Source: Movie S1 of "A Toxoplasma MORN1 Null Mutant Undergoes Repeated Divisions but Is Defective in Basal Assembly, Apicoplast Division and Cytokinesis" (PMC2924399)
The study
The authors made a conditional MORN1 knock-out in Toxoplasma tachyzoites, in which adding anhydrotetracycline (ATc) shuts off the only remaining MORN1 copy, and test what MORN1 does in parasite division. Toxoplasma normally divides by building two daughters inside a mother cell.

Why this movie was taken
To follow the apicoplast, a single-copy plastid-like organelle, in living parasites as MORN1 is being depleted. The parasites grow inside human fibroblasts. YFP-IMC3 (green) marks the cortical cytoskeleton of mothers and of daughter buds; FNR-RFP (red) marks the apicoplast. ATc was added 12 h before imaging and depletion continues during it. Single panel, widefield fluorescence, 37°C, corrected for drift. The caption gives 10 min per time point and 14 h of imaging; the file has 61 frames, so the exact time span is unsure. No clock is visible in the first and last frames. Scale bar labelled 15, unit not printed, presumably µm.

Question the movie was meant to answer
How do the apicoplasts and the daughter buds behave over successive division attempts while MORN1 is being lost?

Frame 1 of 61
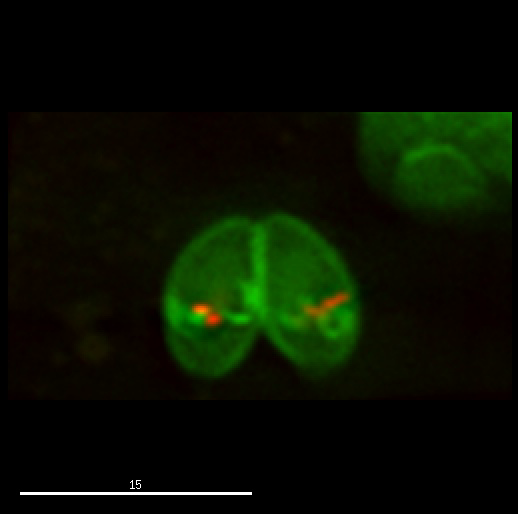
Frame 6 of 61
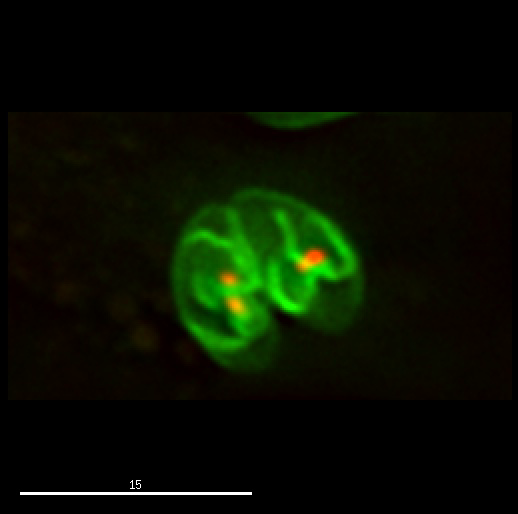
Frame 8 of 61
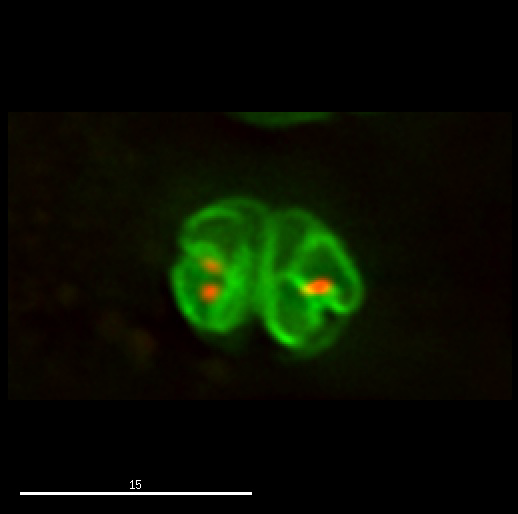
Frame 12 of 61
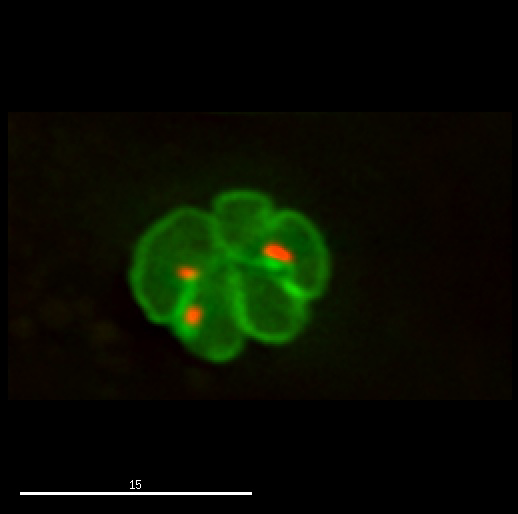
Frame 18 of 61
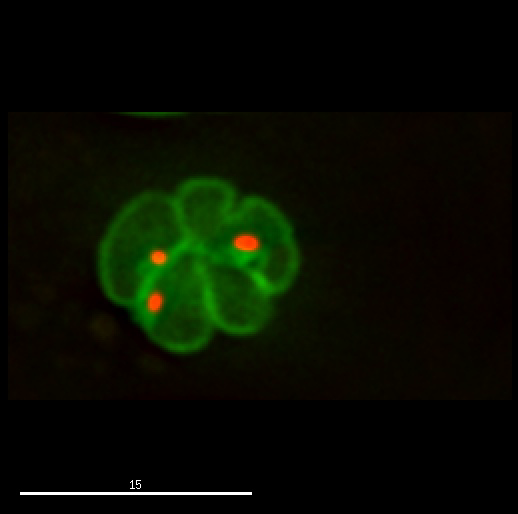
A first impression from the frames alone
Sister plastids diverge: one splits, the other pinches and then draws back into one body. Seen: in frames 1-2 both plastids are elongated or two-lobed, and IMC3-rich patches lie near both ends of the right-hand rod. By frame 4 the left-hand lobes are separate. The right-hand plastid is also waisted, with each lobe beside bud scaffold, but by frames 6-7 it is one short, thick body and stays single. Established: plastid ends normally associate with the centrosomes of the two buds, and MORN1 sits at the bud's basal edge. Inference: in the right-hand cell the failure probably came after two-ended placement, at the cutting step or through loss of tension on one end, not from failure to elongate. Two cells sharing one vacuole and the same ATc exposure make a natural comparison, perhaps straddling a MORN1 threshold.

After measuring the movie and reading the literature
One plastid divides; its neighbour's collapses back
In one pair of neighbouring parasites losing the protein MORN1, both stretched their single plastid between two daughter buds, but one (1 of 2) split it while in the other (1 of 2) it was two-lobed for about 20-30 minutes and then shortened into one body with most of the material, a failed division the authors report without describing the two-lobed step.

First, the limits. This is one pair of parasites: 1 of 2 plastids split, 1 of 2 collapsed. There is no untreated movie, no MORN1, DrpA or centrosome marker, and no 3D. The test for a physical neck came out negative at the key frame, 4.

Toxoplasma stretches its single plastid between two daughter buds and cuts it. In frame 2 both plastids are long rods, the right one longer (4.75 against 3.76 bar units), so failure to elongate is excluded. From frame 3 the left plastid is two bodies. The right one shows two lobes in frames 3-4, beside bud scaffold, with a dip to about 0.4 of the dimmer lobe; lobe spacing falls from 3.24 to 0.39 over frames 2-7 and the dip is gone by frame 6. It is one connected object in 50 of the 51 frames considered.

The lower lobe carried 39-45% of the right plastid's signal. Losing it would cut the right-to-left ratio to about 0.58; the ratio stayed at 0.85-1.06 through frame 15, and at 0.82-1.03 at ten frames when clipping was allowed for. Most of it was therefore drawn in. Partial loss later cannot be excluded. The left plastid shortens too; what differs is separation.

'Pinch' is the weak word. Signal bridges the lobes at frame 3 only if the outermost peaks are used; at frame 4 blur from two separate lobes explains the valley. The rod was already uneven at frame 2. One thick body and two touching ones cannot be told apart afterwards.

The best reading, inferred, is failed scission after placement in both buds. It is also the authors' reading of this movie: plastids insert into buds and elongate, fission proceeds left and fails right. Their counts, 93.5% two-plastid cells without ATc and about half after 12 h, make a split pair ordinary, and they note mixed phenotypes within a vacuole. Figure 6A skips frames 2-7, so only the two-lobed stage and its collapse are left as new.

Collapse has a wild-type relative: plastids held by one centrosome extend and fall back (PMC10653800). Lost anchoring is a real rival; lost cutting and lost hold cannot be ordered here. The MORN1-threshold idea is untested: the blot shows only about half lost at 24 h and no value at 12 h. The observation is real, mostly reported, and its added step rests on one plastid.

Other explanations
(1) Lost centrosome/bud hold at the lower end, with no cutting defect needed. FOR: wild-type plastids held by one centrosome extend and then collapse (PMC10653800); only the lower end retreats. AGAINST: lower lobe sat by its bud for frames 3-5, and the source's counts point to fission. About 20%. (2) Cut near frame 4, then both pieces lay in or beside one bud, touching or fused. FOR: the frame 4 mirror test fits two separate lobes, and two components still fit later. AGAINST: single connected object in 50 of 51 frames considered; brief bridge signal at frame 3. About 10%. (3) Waist is bending, tilt or uneven label in a continuous rod, exaggerated by sharpening. FOR: dip already present at frame 2; single view; wild-type plastids bend and branch. AGAINST: in frame 4 it lies at IMC3 scaffold between the buds. About 10%; this removes the 'pinch', not the collapse. (4) Simple loss or defocus of the lower lobe: rejected, R/L stayed well above 0.58, though a partial loss is not excluded.

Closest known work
Nearest: PMC2924399, the source (opened), same two cells, same divergence and same reading as failed fission. Left as new: only the frames 2-7 sequence, two-lobed then collapsed, in 1 plastid. PMC10653800 (opened): wild-type plastid extends toward the second centrosome then collapses; MyoF loss places plastids in one daughter. Same motion, different cause and minutes-scale timing. PMC9103881 (review, opened): plastid division needs MORN1; DrpA lies at the pinch where basal complexes meet. PMC2816694 (opened): MORN1 knockout loses plastids, scored by vacuole. PMC13639030 (opened): APP1 loss missegregates plastids while fission proceeds. Not readable: DrpA paper PMC3941992 and Nishi 2008 PMC6810632; the source says DrpA mutants constrict without fission, possibly the closest precedent, unchecked.

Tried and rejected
Simple loss or defocus of the lower lobe (R/L too high). Failure to elongate (R is the longer rod). Spliced or repeated frames (none in 1-13). Shortening as an R-only defect (L shortens too). Physical neck at frame 4 (mirror test negative). Telling one body from two touching ones after frame 6 (two-component fit not decisive). Strict signal conservation late in the movie (clipping-aware fit unstable). Second division (file ends first). MORN1 threshold between siblings (no marker). Literature searches showed no report of this exact live sequence, but key older papers were not readable.

